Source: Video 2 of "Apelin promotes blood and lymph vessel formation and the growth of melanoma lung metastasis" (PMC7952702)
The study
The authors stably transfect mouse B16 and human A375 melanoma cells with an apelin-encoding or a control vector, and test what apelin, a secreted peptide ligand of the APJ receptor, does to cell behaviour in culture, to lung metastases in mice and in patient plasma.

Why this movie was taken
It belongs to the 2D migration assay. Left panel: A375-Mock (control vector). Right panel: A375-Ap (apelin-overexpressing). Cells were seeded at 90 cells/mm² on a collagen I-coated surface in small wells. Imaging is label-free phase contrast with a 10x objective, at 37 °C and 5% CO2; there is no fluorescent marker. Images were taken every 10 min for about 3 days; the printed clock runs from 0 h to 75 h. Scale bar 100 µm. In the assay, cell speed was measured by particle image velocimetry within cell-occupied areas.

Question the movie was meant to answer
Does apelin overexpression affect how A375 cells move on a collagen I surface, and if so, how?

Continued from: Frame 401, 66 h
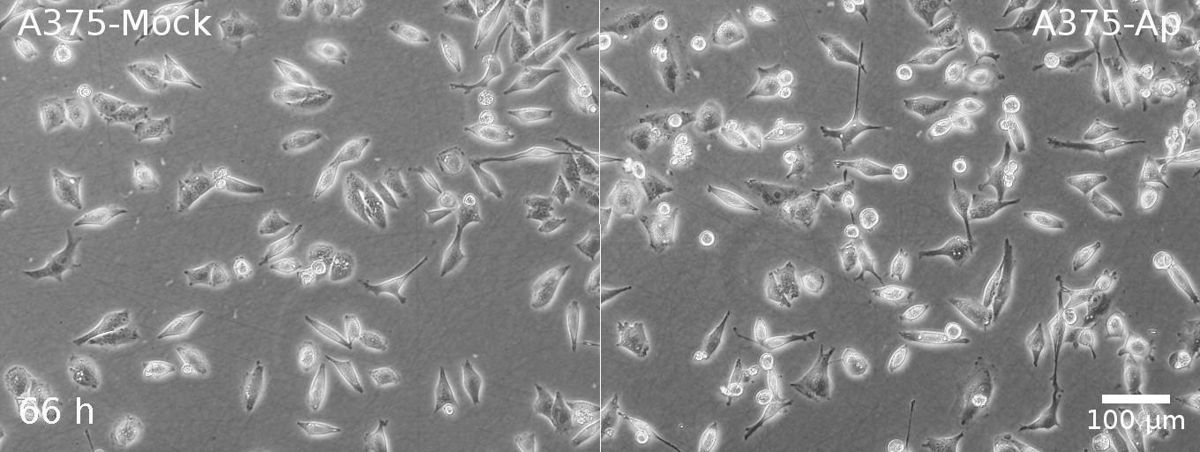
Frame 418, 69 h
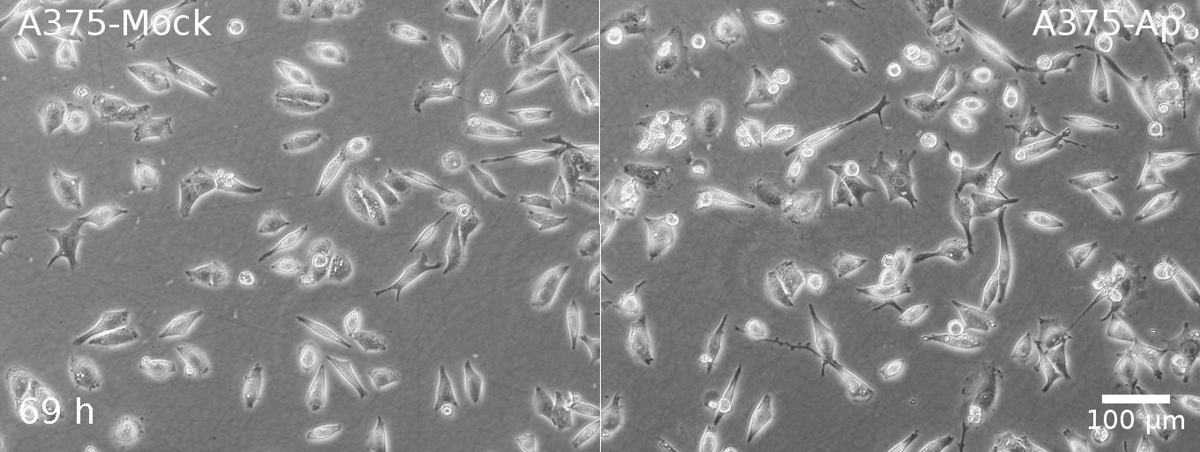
The long tail A375-Ap drew out by 66 h let go early in this interval: it shortened sharply within about half an hour, leaving a compact forked cell. By 69 h what is probably the same cell had crept sideways and was stretched with a neighbour into a chain of about 170 µm, another turn of the extension-release cycle.

Other Ap cells are at rest. One spindle, a nearby pair and a sphere-tipped spindle hold their places for all 3 h with open collagen around them, so crowding cannot explain it. Ap motility therefore looks intermittent, perhaps with pauses between bursts of traction.

Re-spreading also runs both ways. One round Ap cell flattened within about an hour, while elongated cells elsewhere gave way to a cluster of spheres by 69 h, probably through rounding up.

Most Mock cells stayed local, though the star-shaped one near the centre moved back about 50 µm along its former tail.

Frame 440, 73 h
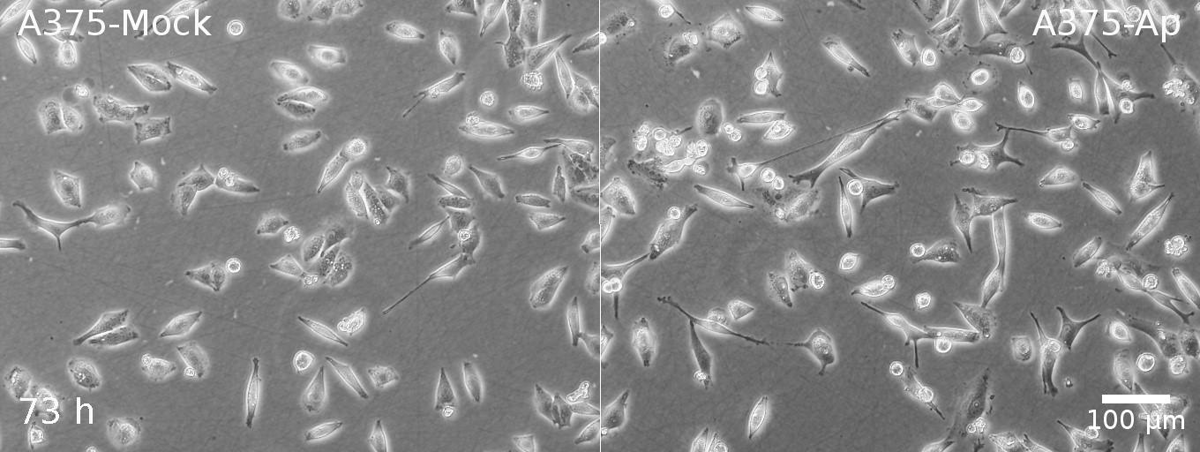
A375-Ap cells are losing some of their poorly attached members to probable death while the spread ones keep remodelling. Two smooth round Ap bodies near the right edge became grape-like clusters, one by about 70 h and the other by about 71-72 h, and neither recovered by 73 h, consistent with apoptotic blebbing. Passengers therefore seem to have mixed fates, since others have re-spread. One round Mock body also turned lumpy by about 73 h, so probable death is not peculiar to Ap. Spheres also gathered into a larger Ap clump, probably herded by spread cells pulling beneath them.

The 170 µm Ap chain lost its second cell early on; the long spindle then stayed roughly in place with spheres riding on it and was joined by a star-shaped neighbour. In another Ap pair, one cell was drawn back roughly 150 µm along its own long process in little over an hour from about 70 h, another front-rear swap. The spindle it left behind shortened into a compact body by 71-72 h and stayed put, still tied to it by a thin fibre. Several Ap spindles rest in open space.

Most Mock cells stayed local. The star-shaped one near the centre advanced, then drew its body back along the same axis, leaving a tail over 100 µm, so Mock traction can be vigorous yet give little net travel.

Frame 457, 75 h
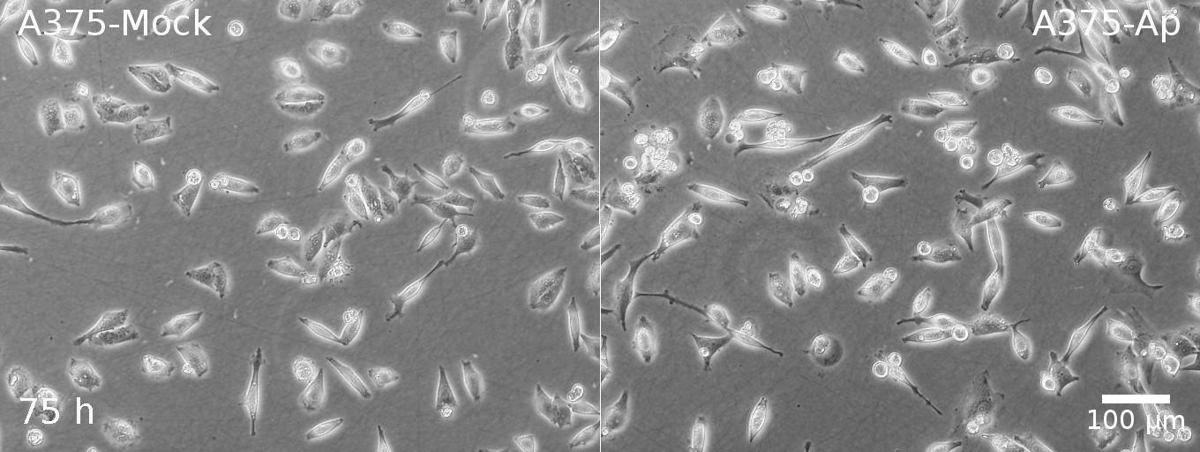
The A375-Ap population ends the movie still remodelling quickly, and death is no longer limited to weakly attached cells. One spread Ap spindle in open collagen lost its grip by about 74 h, rounding within half an hour into a grainy body and then a small sphere, consistent with apoptotic blebbing, though mitotic rounding remains possible. Another Ap cell drew in its processes and swelled into a dull, round body that had not recovered by 75 h, probably losing membrane integrity. Nearby, a star-shaped Ap cell gathered several spheres, then crawled on with only some of them. Other Ap cells, including a long spindle-and-neighbour group, barely moved.

Most Mock cells stayed local, but the star-shaped one moved its body roughly 70 µm along its former tail, another front-rear swap, and a second crawled about 60 µm. Apelin overexpression thus accompanies more frequent repositioning, not a new mode of crawling; because velocimetry also counts reshaping and carried spheres, it cannot alone separate these.

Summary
Melanoma cells crawl on collagen I by extending a front, gripping, contracting and releasing the rear. At 0 h most Mock cells were spread in many directions with spiky margins, while many A375-Ap cells were already spindles or tripods. Mock cells also became spindles and triangles by 9-29 h, but many then held their places for hours, and several sites look almost unchanged from 50 to 75 h. Ap cells were fastest early, at roughly 25 µm/h in the first 9 h, when about half of their area no longer matched itself an hour later; they slowed to roughly 13 µm/h by the end, when only about a fifth changed per hour. Mock stayed near 4-6 µm/h, close to the measurement floor. Ap processes reached 150-250 µm, then shortened within minutes to an hour (for example 29-31 h and 52-54 h), probably when contraction overcame adhesion at one end.

The populations overlap. Some Mock cells crawled about 100-200 µm (37-40 h, 42-50 h), and many Ap cells rested, some in open space (66-69 h). Round doublets flattened into probable daughters in both lines. Many Ap spheres rode on spread cells; some probably re-spread, while others turned grainy and probably died (70-75 h). A few Mock cells also rounded for hours, and one re-spread after about 6 h (58-65 h).

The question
Apelin-overexpressing cells moved and reshaped about three to four times faster than Mock on collagen I throughout, although both their speed and their turnover of position fell. The main difference seems to be how often cells travel, since Mock cells could polarise, draw out tails and migrate. The early redistribution (0-9 h) shows it best; the many matchable Mock cells at 50, 62 and 75 h show the contrast.

The movie answers partly. It supports a positive association in one field per line. Unequal density is an unlikely explanation, because when each line covered about a quarter of the surface Ap still moved about five times faster. It does not show that APJ signalling is the cause: clonal differences remain possible. The same measurement in the study's B16 movie gives the opposite order over the first 12 h (Mock faster than Ap), so the effect is not general, and in other work B16 cells lacking APJ were described as more migratory (PMC9912982), whereas apelin raised motility in colon cancer cells (PMC6115746). It also cannot separate speed, persistence and reshaping; single-cell tracking and APJ blockade would help.

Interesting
1. Front and rear swap. Ap cells drew their bodies back toward anchored tails or processes (30-31 h, 54-56 h, 70-72 h), once about 200 µm in under an hour (53-54 h), and a Mock cell did so too (66-75 h). A firm anchor may redirect contraction, giving much motion but little net travel. Fairly sure of the behaviour, unsure of the mechanism. Test: live paxillin and myosin reporters, with ROCK inhibition.

2. Round cells persist for hours, and in Ap they often ride on spread neighbours. Apelin may weaken substrate grip while sparing cell-cell attachment, perhaps helping cells survive detached, although some riders are probably dying. Round cells were usually commoner in the Ap field, but a Mock sphere also survived about 6 h and re-spread, so recovery is not unique to Ap. Confident they persist for hours, unsure of most fates. Test: caspase and membrane-integrity dyes, integrin staining, and replating of collected spheres.

3. Growth seems to slow below confluence. The cell-covered area rose until about 40-45 h, then levelled off at just under 40% in Mock and just under 50% in Ap. Depleted medium in small wells, light stress or cell loss could explain this, and could also contribute to the slowing of Ap cells. Moderate confidence, because area is not a count and cells cross the field edges. Test: whole-well counts, a cell-cycle reporter and medium renewal.

